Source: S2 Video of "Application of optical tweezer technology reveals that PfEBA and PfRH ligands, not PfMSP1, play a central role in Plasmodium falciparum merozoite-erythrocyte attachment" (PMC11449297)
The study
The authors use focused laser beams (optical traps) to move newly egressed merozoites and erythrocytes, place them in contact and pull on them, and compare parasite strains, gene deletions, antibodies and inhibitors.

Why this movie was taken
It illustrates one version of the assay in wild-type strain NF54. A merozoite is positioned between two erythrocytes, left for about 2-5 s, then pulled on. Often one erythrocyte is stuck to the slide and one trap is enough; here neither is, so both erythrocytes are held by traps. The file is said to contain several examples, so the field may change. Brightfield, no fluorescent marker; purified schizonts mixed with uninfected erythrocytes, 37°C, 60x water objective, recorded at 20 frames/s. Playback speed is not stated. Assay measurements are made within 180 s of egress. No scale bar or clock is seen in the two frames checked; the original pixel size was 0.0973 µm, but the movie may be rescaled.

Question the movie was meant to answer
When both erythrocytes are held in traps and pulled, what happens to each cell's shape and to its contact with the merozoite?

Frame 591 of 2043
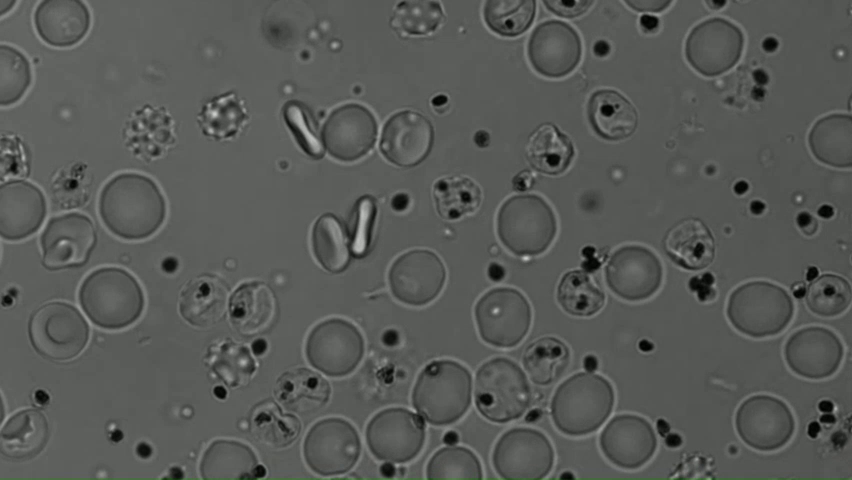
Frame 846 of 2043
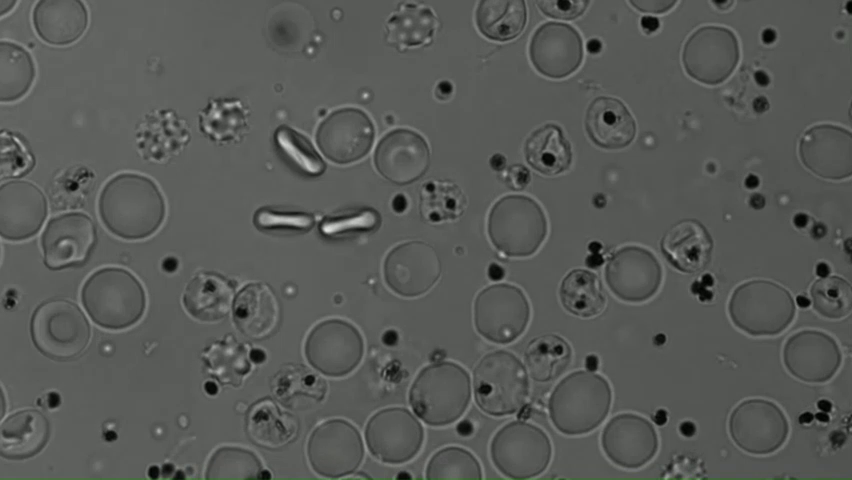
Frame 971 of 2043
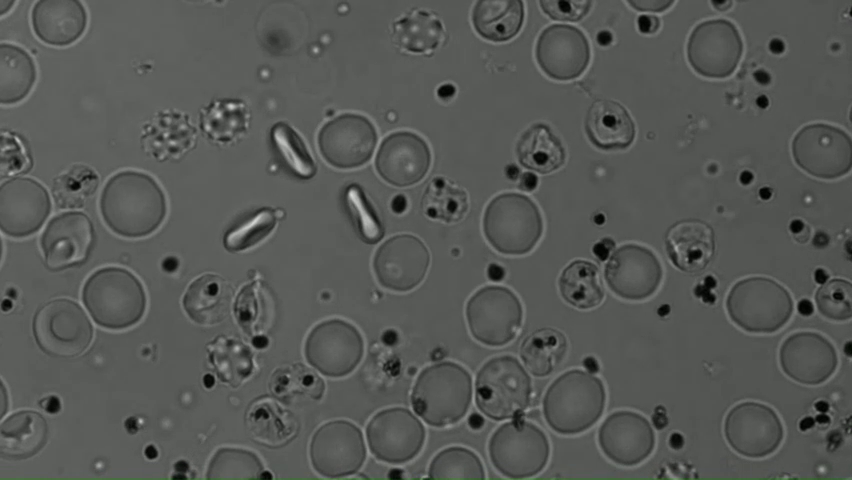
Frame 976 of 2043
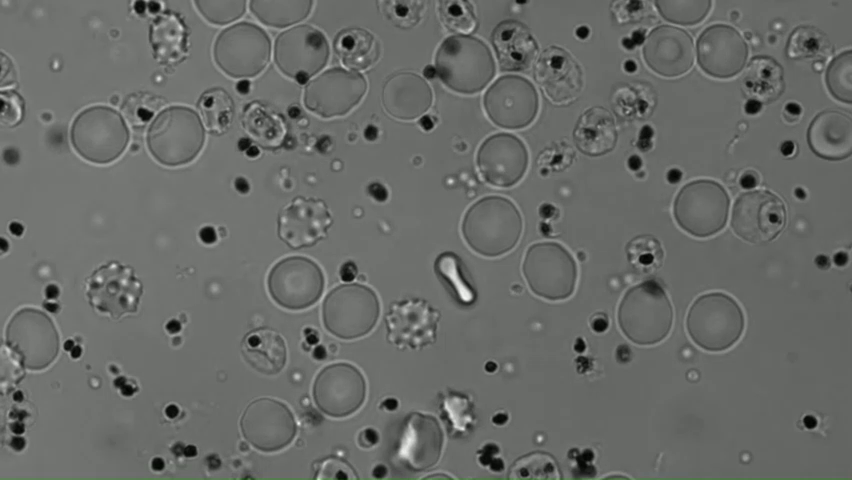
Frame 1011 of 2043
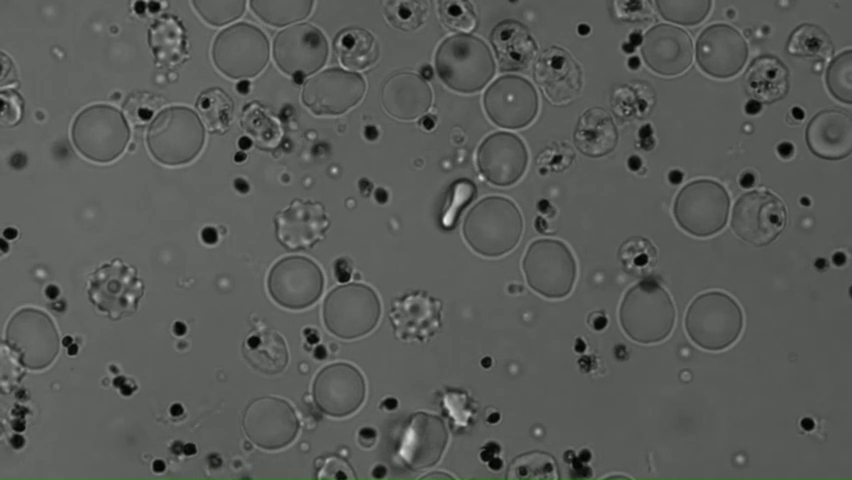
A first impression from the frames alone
A transient crease runs inward from a rim particle on a bystander erythrocyte, a possible spontaneous merozoite-induced deformation. Seen: a bright particle sits at the junction of these two cells in several earlier frames (409, 700, 758). Around 817-875 a short streak or row of bright spots runs from the particle into the round cell's face. The streak is faint at 933 and not evident at 971. The notes do not mention it. Known: merozoites often deform the erythrocyte strongly before entry. Inference: an attached merozoite may have creased this membrane without being pulled, while the trapped pair showed no wrapping. Several small particles crossing the cell's face could look the same. Entry is not shown.

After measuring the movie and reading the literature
Apparent cell crease is more likely beaded debris
A bright streak seen on one red blood cell beside a probable malaria parasite is more likely a small beaded thread lying on, under or stuck to the cell than a fold made by the parasite, although one focal plane cannot settle this.

First, what could not be settled. Above, below and inside the cell cannot be separated in one brightfield plane, and no dye was used. A test of rotation partly went against my reading: from 777 to 897 the far bead turned 26 degrees about the cell centre and the near bead 17, close to a dark body on the rim (28) and unlike the bright particle (3). The streak therefore probably belongs to the cell for that time, stuck to it or inside it, and is not just drifting past.

The streak is real in this one cell. Two or three bright beads score 13.0 at 813-876, against 1.83±0.26 on a reference face. It is not brief: face features appear from about 209, are strongest at 305-348, and persist at 931-973.

A crease made by the rim particle is poorly supported. The near bead stays 10.7-19.7 px from the particle and 8 of 8 profiles show a trough between them, although optical rings contribute. Near and far beads move together step by step (r 0.55/0.61), the far bead and particle do not (0.01/-0.22), and the streak midpoint and particle do not (0.29/-0.15). In favour of coupling, the near bead's x steps correlate with the particle (0.46), and slow x positions correlate strongly (0.79 and 0.84), which shared trends may explain. Flanks near the particle are not indented. The edge at the particle reads as much as 2.1 px inward at 817, but the particle's light crosses the edge there; 2 control cells show similar rim gaps.

The best positive evidence is one free object in the same field. It has at least two beads in 29 of 31 sampled frames, similar spacing (9.4±3.5 against 11.1±1.2 px) and similar bead co-motion (0.52/0.62). Other rods float in the second field. Against this, a linked streak was found in only 1 of 136 round-cell detections, the original cell, with a detector that missed it at 873. Filaments on cells are thus uncommon here.

I conclude, at about 65%, that a beaded filament lies on, under or stuck to this cell. That it came from egress is inference from PMC4233320. The paper does not report it in the text searched or in Figs 1, 2, 4, S1-S3 and S5. Merozoite-made deformation is known (PMC4344246), so the first reading would not be new either. Interest is low.

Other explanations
(a) Structure inside the erythrocyte (vesicles, tubule, earlier parasite), 16%. For: net turning close to the rim body (far bead 26 vs 28 degrees), long residence, unique to this cell in the count. Against: a matching free object is in the medium; no step-wise angular correlation. (b) Crease or invagination made by the rim particle, 9%. For: slow co-movement (r 0.79 near, 0.84 far, x), weak step coupling of near bead in x, edge reading up to -2.1 px at 817. Against: present about 600 frames earlier, trough between particle and bead in 8 of 8 profiles, particle net turn 3 vs 17-26 degrees for beads, flanks not indented. (c) Several unlinked particles, 7%. For: scattered beads at 557-561. Against: near and far beads move together. (d) Focus only, 3%. Visibility follows reference rim contrast from frame 700 (rho 0.38, p=0.001), but the reference face never shows it. Particle entry at 801-845 is not shown: its projected position goes from 1.12R to 0.8R, as for particles riding over 2 control cells.

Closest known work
PMC4344246 (Weiss 2015, opened) is nearest to the first reader's interpretation: free P. falciparum merozoites deform erythrocytes, scored 0-3, more strongly in invaders. Same: untrapped contact. Differs: no deformation is demonstrated here, so nothing new is left on that reading. PMC4233320 (Tiffert & Lew 2014, opened): host membrane after egress ends as a linked bunch of vesicles; a possible source of the filament, identity unproven; what is left is an unidentified filament on one cell. PMC11449297 (source, opened): same movie, event not discussed. PMC4184798, PMC10721198 (search abstracts only): wrapping models.

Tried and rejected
Particle track in a check jumped to the neighbour's halo after 813; discarded, redone in 21. Free-filament brightness in a check included a cell edge; its correlation is not used. Control width for cell c1 in a check was mislocated, not used; rim particle 4.0 px and assay particle 4.5 px wide, compatible with a merozoite but not specific. My earlier wording that the streak 'does not turn with the rim body' relied on the kymograph over most of 350-800; in 777-897 a check shows net turning close to it, so that wording is withdrawn. Splices: no near-duplicate sampled frames; the field cut at 977 is after the event. Every 4th frame was available.

